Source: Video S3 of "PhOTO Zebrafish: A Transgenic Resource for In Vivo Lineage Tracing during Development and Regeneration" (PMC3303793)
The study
The authors made transgenic zebrafish lines that express a blue protein (Cerulean) and a green-to-red photoconvertible protein (Dendra2) in all cells, one on membranes and one in nuclei, so that chosen cells can be marked with 405 nm light and followed among all the others.

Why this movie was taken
It shows the PhOTO-M line in use in a live heterozygous F1 embryo, from late gastrulation (>80% epiboly) to early segmentation. Animal pole view, confocal maximum projections of the first 21 µm in depth. A: H2B-Cerulean, all nuclei (called blue, looks cyan). B: unconverted memb-Dendra2, membranes (green). C: photoconverted memb-Dendra2 (red), segmented so that only the tracked cells are shown; a few photoconverted cells of the overlying enveloping layer were left out. D: merge, plus segmented nuclei of the red cells as multi-coloured surfaces. The clock in D runs from 00h:00m to 05h:04m. Scale bar 50 µm.

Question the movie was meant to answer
What do the photoconverted cells and their membranes do over this period, relative to each other and to the surrounding cells?

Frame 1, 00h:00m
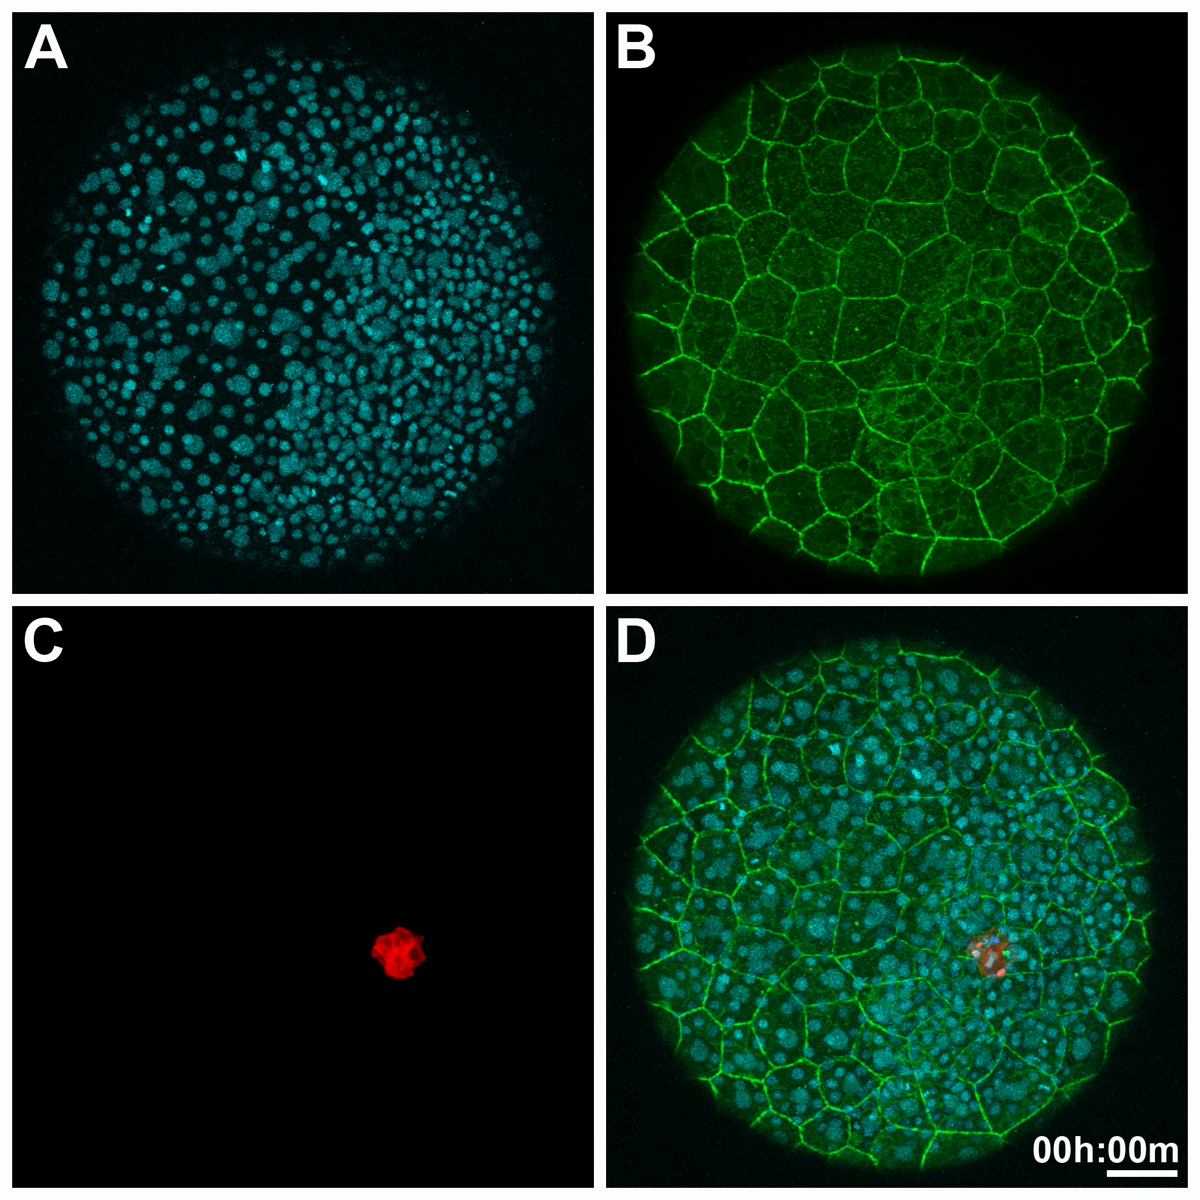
The system is the animal cap of a zebrafish embryo late in gastrulation, when the blastoderm has spread over most of the yolk. It has two cell populations. The enveloping layer is a one-cell-thick epithelium whose tight borders seal the embryo, and memb-Dendra2 outlines its broad polygonal cells, which H2B-Cerulean shows to have large nuclei. Beneath lie the deep cells, small and loosely adherent, which form the embryo proper. In other work, they converge toward the dorsal midline and rearrange, while ectoderm at this pole contributes to forebrain and eyes.

The deep cells are already unevenly distributed: small nuclei crowd one side, where fine membrane outlines show beneath the enveloping layer, and thin out on the other. The crowded side is probably the anterior neural plate and the sparser side non-neural ectoderm, though no fate marker confirms this. A few bright, compact nuclei suggest ongoing division.

Violet light has converted memb-Dendra2 in one compact deep-cell patch, roughly 35–40 µm across, within the crowded region. Existing converted protein stays with these cells and is shared among their daughters, so the experiment asks whether neighbours stay together, divide, disperse or change shape. For now they touch one another, with short, angular edges and no long processes.

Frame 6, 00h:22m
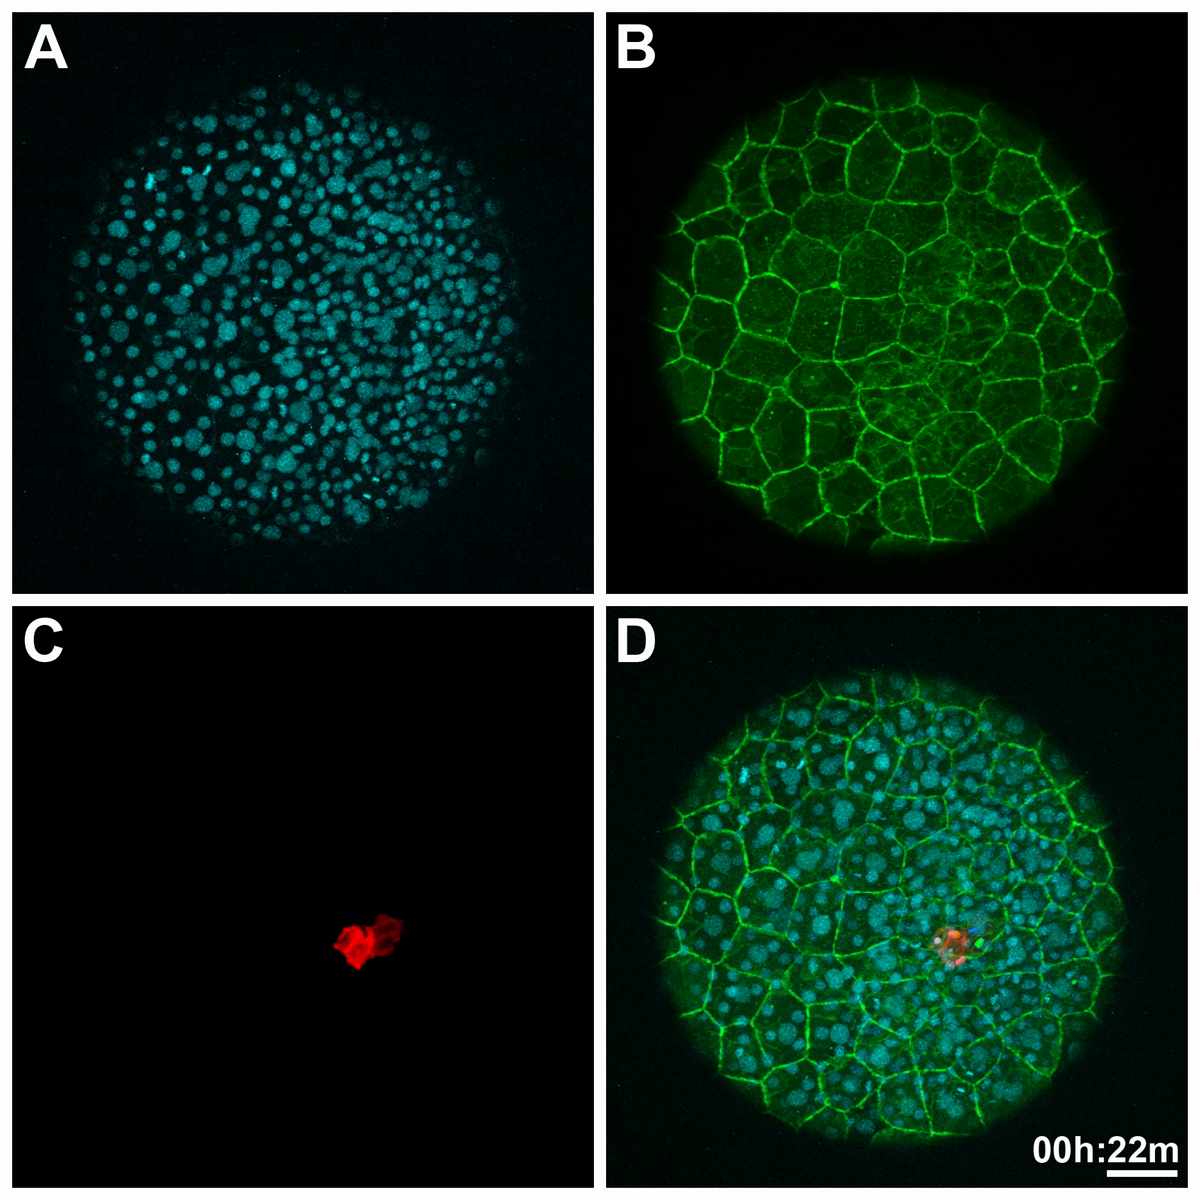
The deep cells are moving as a sheet toward the sparsely populated side, sliding beneath an almost stationary enveloping layer. The photoconverted patch has shifted about 24 µm in 22 min (roughly 1 µm/min), and the edge of the nuclear crowd has advanced the same way and become less sharp. Neighbours therefore seem to be carried along together. The enveloping layer's borders move by only about 2 µm, so the whole embryo has not rotated by anything like this amount.

Within the patch, the cells have gone from a round cluster to a two-lobed group about 55 µm long: a bright leading cluster and a dimmer trailing lobe, still touching, with segmented nuclei in both. The trailing cells probably lie deeper or hold less converted protein. The visible cap is smaller at this time, so less tissue falls within the imaged depth, and the two lobes need not mean that the cells are coming apart.

Condensed, plate-like chromatin shows untracked cells dividing.

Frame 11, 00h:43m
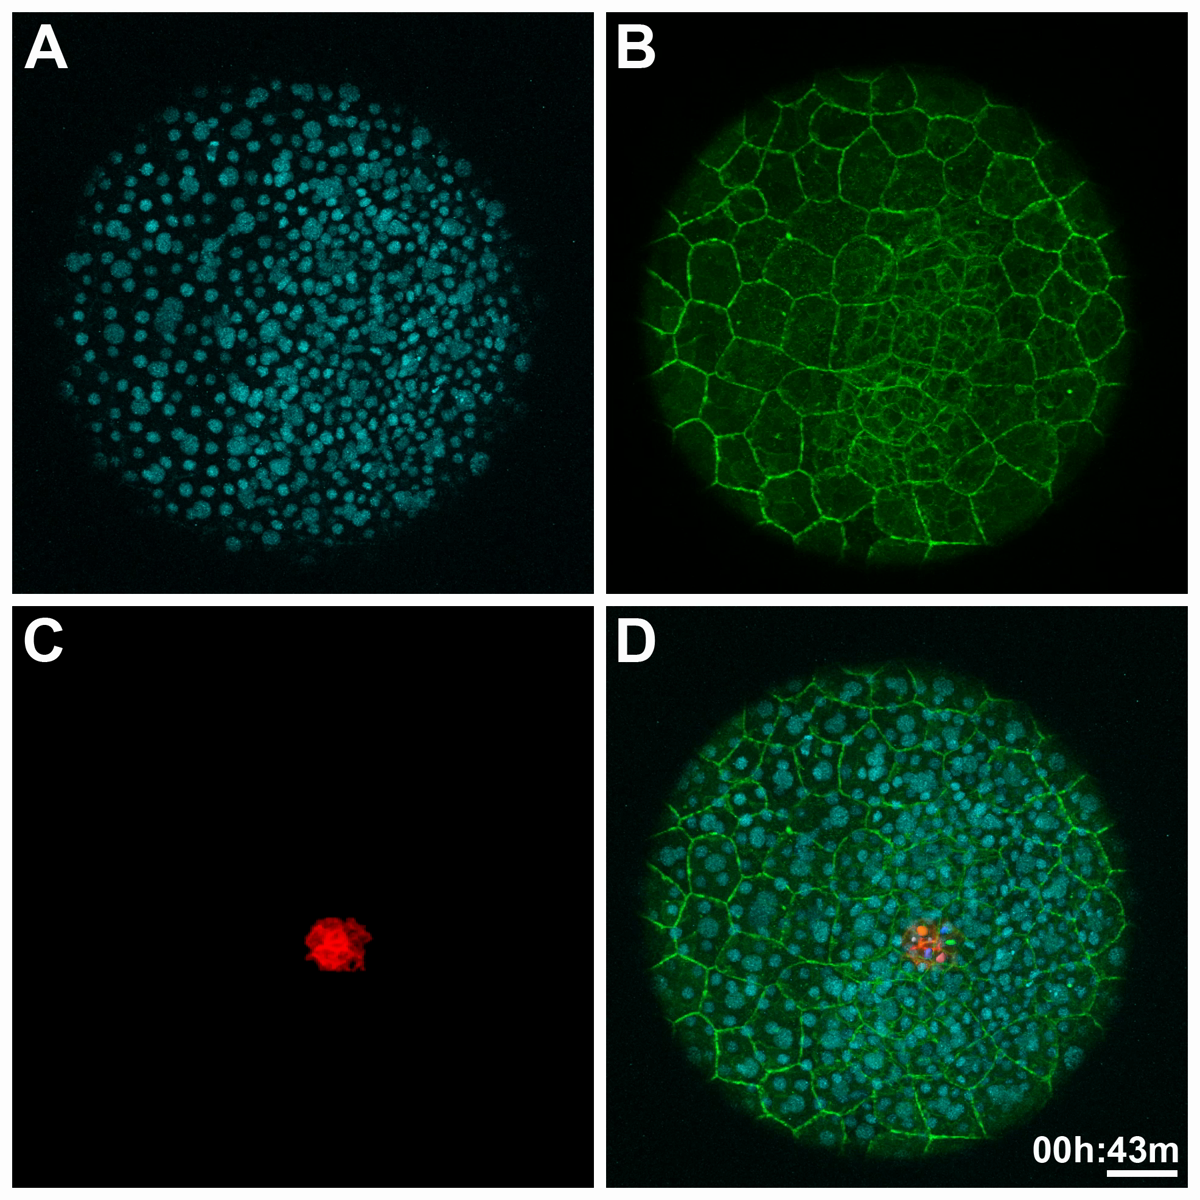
The deep cells keep travelling as a coherent sheet toward the sparsely populated side, and the photoconverted neighbours travel with it. The patch has moved about 20 µm in 21 min, again roughly 1 µm/min, while enveloping-layer cells across both the sparse and the crowded side shift by only 4–6 µm. This fits deep cells sliding beneath the enveloping layer, not whole-embryo rotation. The migration is probably the anterior neural plate and the ectoderm at its edge advancing over the animal pole.

The tracked cells form one compact, roughly 45–50 µm cluster with a mesh of short shared edges and no obvious separated cell. Their segmented nuclei keep much the same arrangement as before, with the dim trailing cells still at the rear, so few neighbours have been exchanged.

Fine deep-cell outlines now show across much of the central cap, consistent with tightly packed cells moving in, though a change in imaged depth could also reveal them. The earlier chromatin plates are gone, so those divisions have probably finished.

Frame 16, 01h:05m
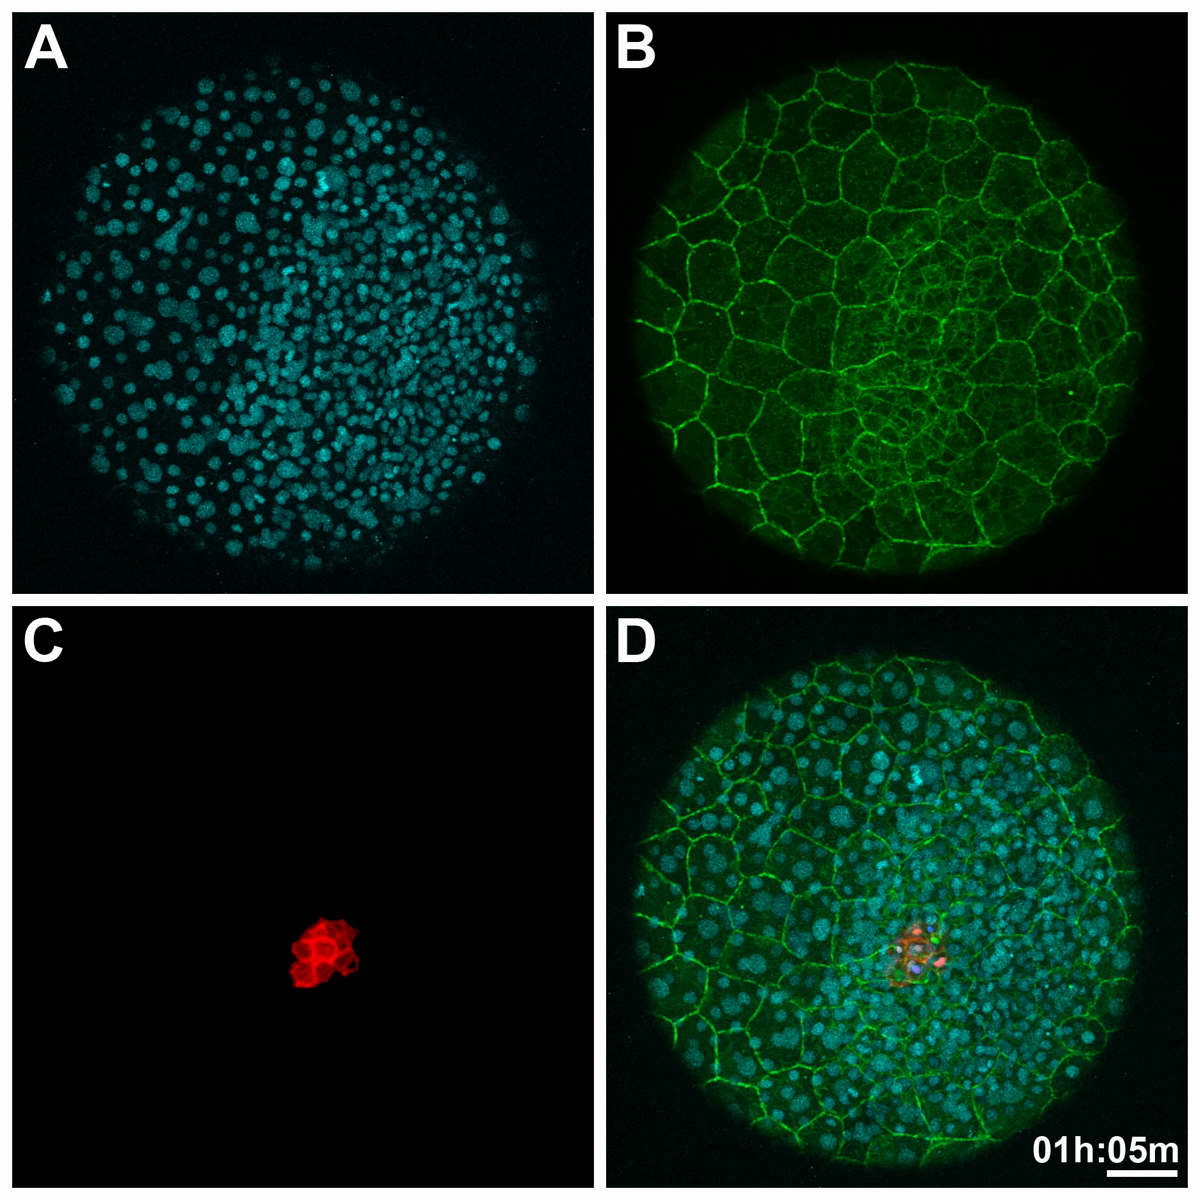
The photoconverted deep cells are still moving together, but more slowly and with a changing arrangement. The patch has advanced only about 12 µm in 22 min (roughly 0.5 µm/min, half its earlier rate), toward the sparse side and partly along the edge of the nuclear crowd. That edge has barely advanced but looks sharper, so the leading part of the presumed neural plate is probably slowing while cells pack in behind it.

The patch has lengthened obliquely to about 55 µm, and memb-Dendra2 now outlines separate polygonal cells with dark interiors where there was a tangle of overlapping edges. The tracked cells have probably flattened or spread into fewer overlapping layers, as in radial intercalation, although a small change in imaged depth would also sharpen the outlines. All stay in contact, with no obvious unlabelled cells between them.

Very bright, compact chromatin away from the patch suggests an untracked cell is dividing. Division within the patch cannot be established here.

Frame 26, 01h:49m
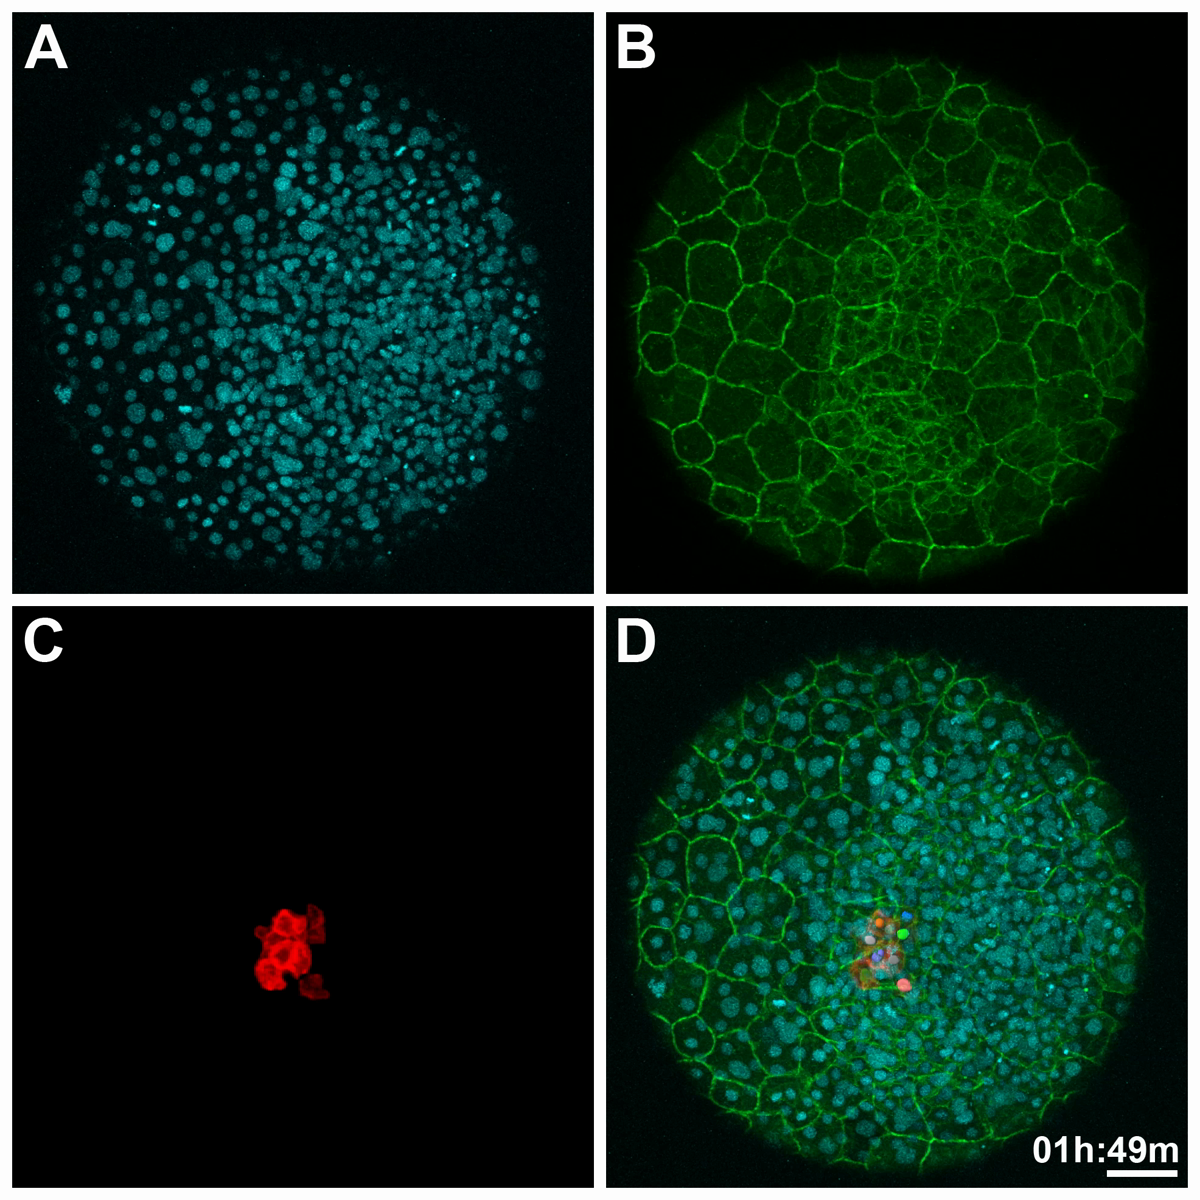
The photoconverted neighbours are beginning to part, while the group travels faster than the front of the crowd ahead of it. The patch moved only 5–10 µm by 01h:27m, then about 15 µm in the next 22 min, so the earlier slowing was a lull, not an arrest. Over the same 44 min the edge of the nuclear crowd advanced about half as far, roughly 10 µm, so the tracked cells are gaining on it. The deep cells in between are probably packing closer, moving aside or sinking. Enveloping-layer borders shift by no more than about 2 µm per interval.

Most tracked cells remain in a bright core, now about 65–70 µm long across the direction of travel. Dimmer cells trail at its rear: one was already projecting by 01h:27m, and another now lies almost detached at the opposite end. Unlabelled deep cells probably fill the dark notches, consistent with cells exchanging neighbours, though gaps could also arise if linking membranes lie too deep or were lost in segmentation.

A companion bright-field view of the same embryo shows a curved step just behind the patch, probably the front of the forming brain. The tracked cells lie ahead of it, so they are more likely rim ectoderm than neural plate proper.

Compact, bright chromatin at scattered sites suggests divisions outside the patch.

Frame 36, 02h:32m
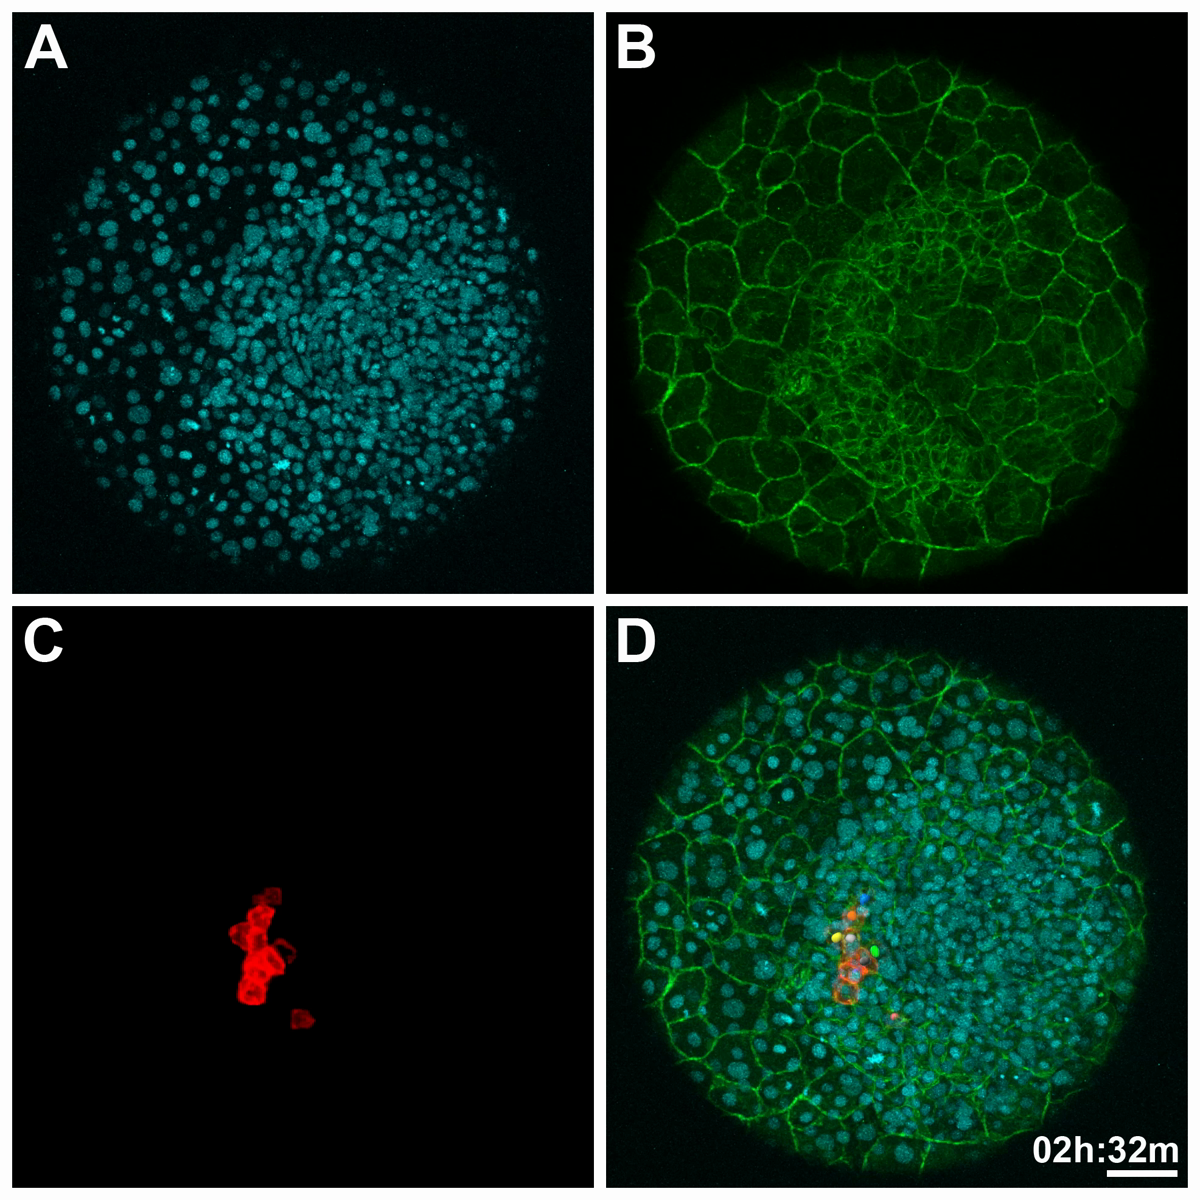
The tracked deep cells are rearranging from a clump into a narrow file along the front of the nuclear crowd, and one has clearly left its neighbours. As the group advanced about 20 µm in 43 min (roughly 0.5 µm/min), the crowd's edge moved about 5 µm and the fine membrane mesh along it about 15 µm, so the tracked cells have moved closer to the front. Their connected part lengthened across the direction of travel from about 70 to 90 µm and thinned to one or two cells across in places. At 02h:10m a dim pair projected ahead, carrying a segmented nucleus not seen before. That nucleus has since stayed almost still while the others caught up.

The dim cell noted earlier as nearly detached now lies roughly 20 µm away, having slid about 24 µm, mainly along the edge, while the group moved forward. That supports neighbour exchange, with unlabelled cells filling the gap.

The crowd's edge is a sharper, curved front, and memb-Dendra2 shows a crescent of fine deep-cell outlines along it. In companion bright-field images two grooves flank the forming brain and converge on the tracked cells, and the crescent lies outside them. It is probably ectoderm rimming the neural plate, where preplacodal ectoderm arises near the end of gastrulation in other work (PMC2944784). Elongation along this rim runs across the body axis, unlike convergence toward the midline.

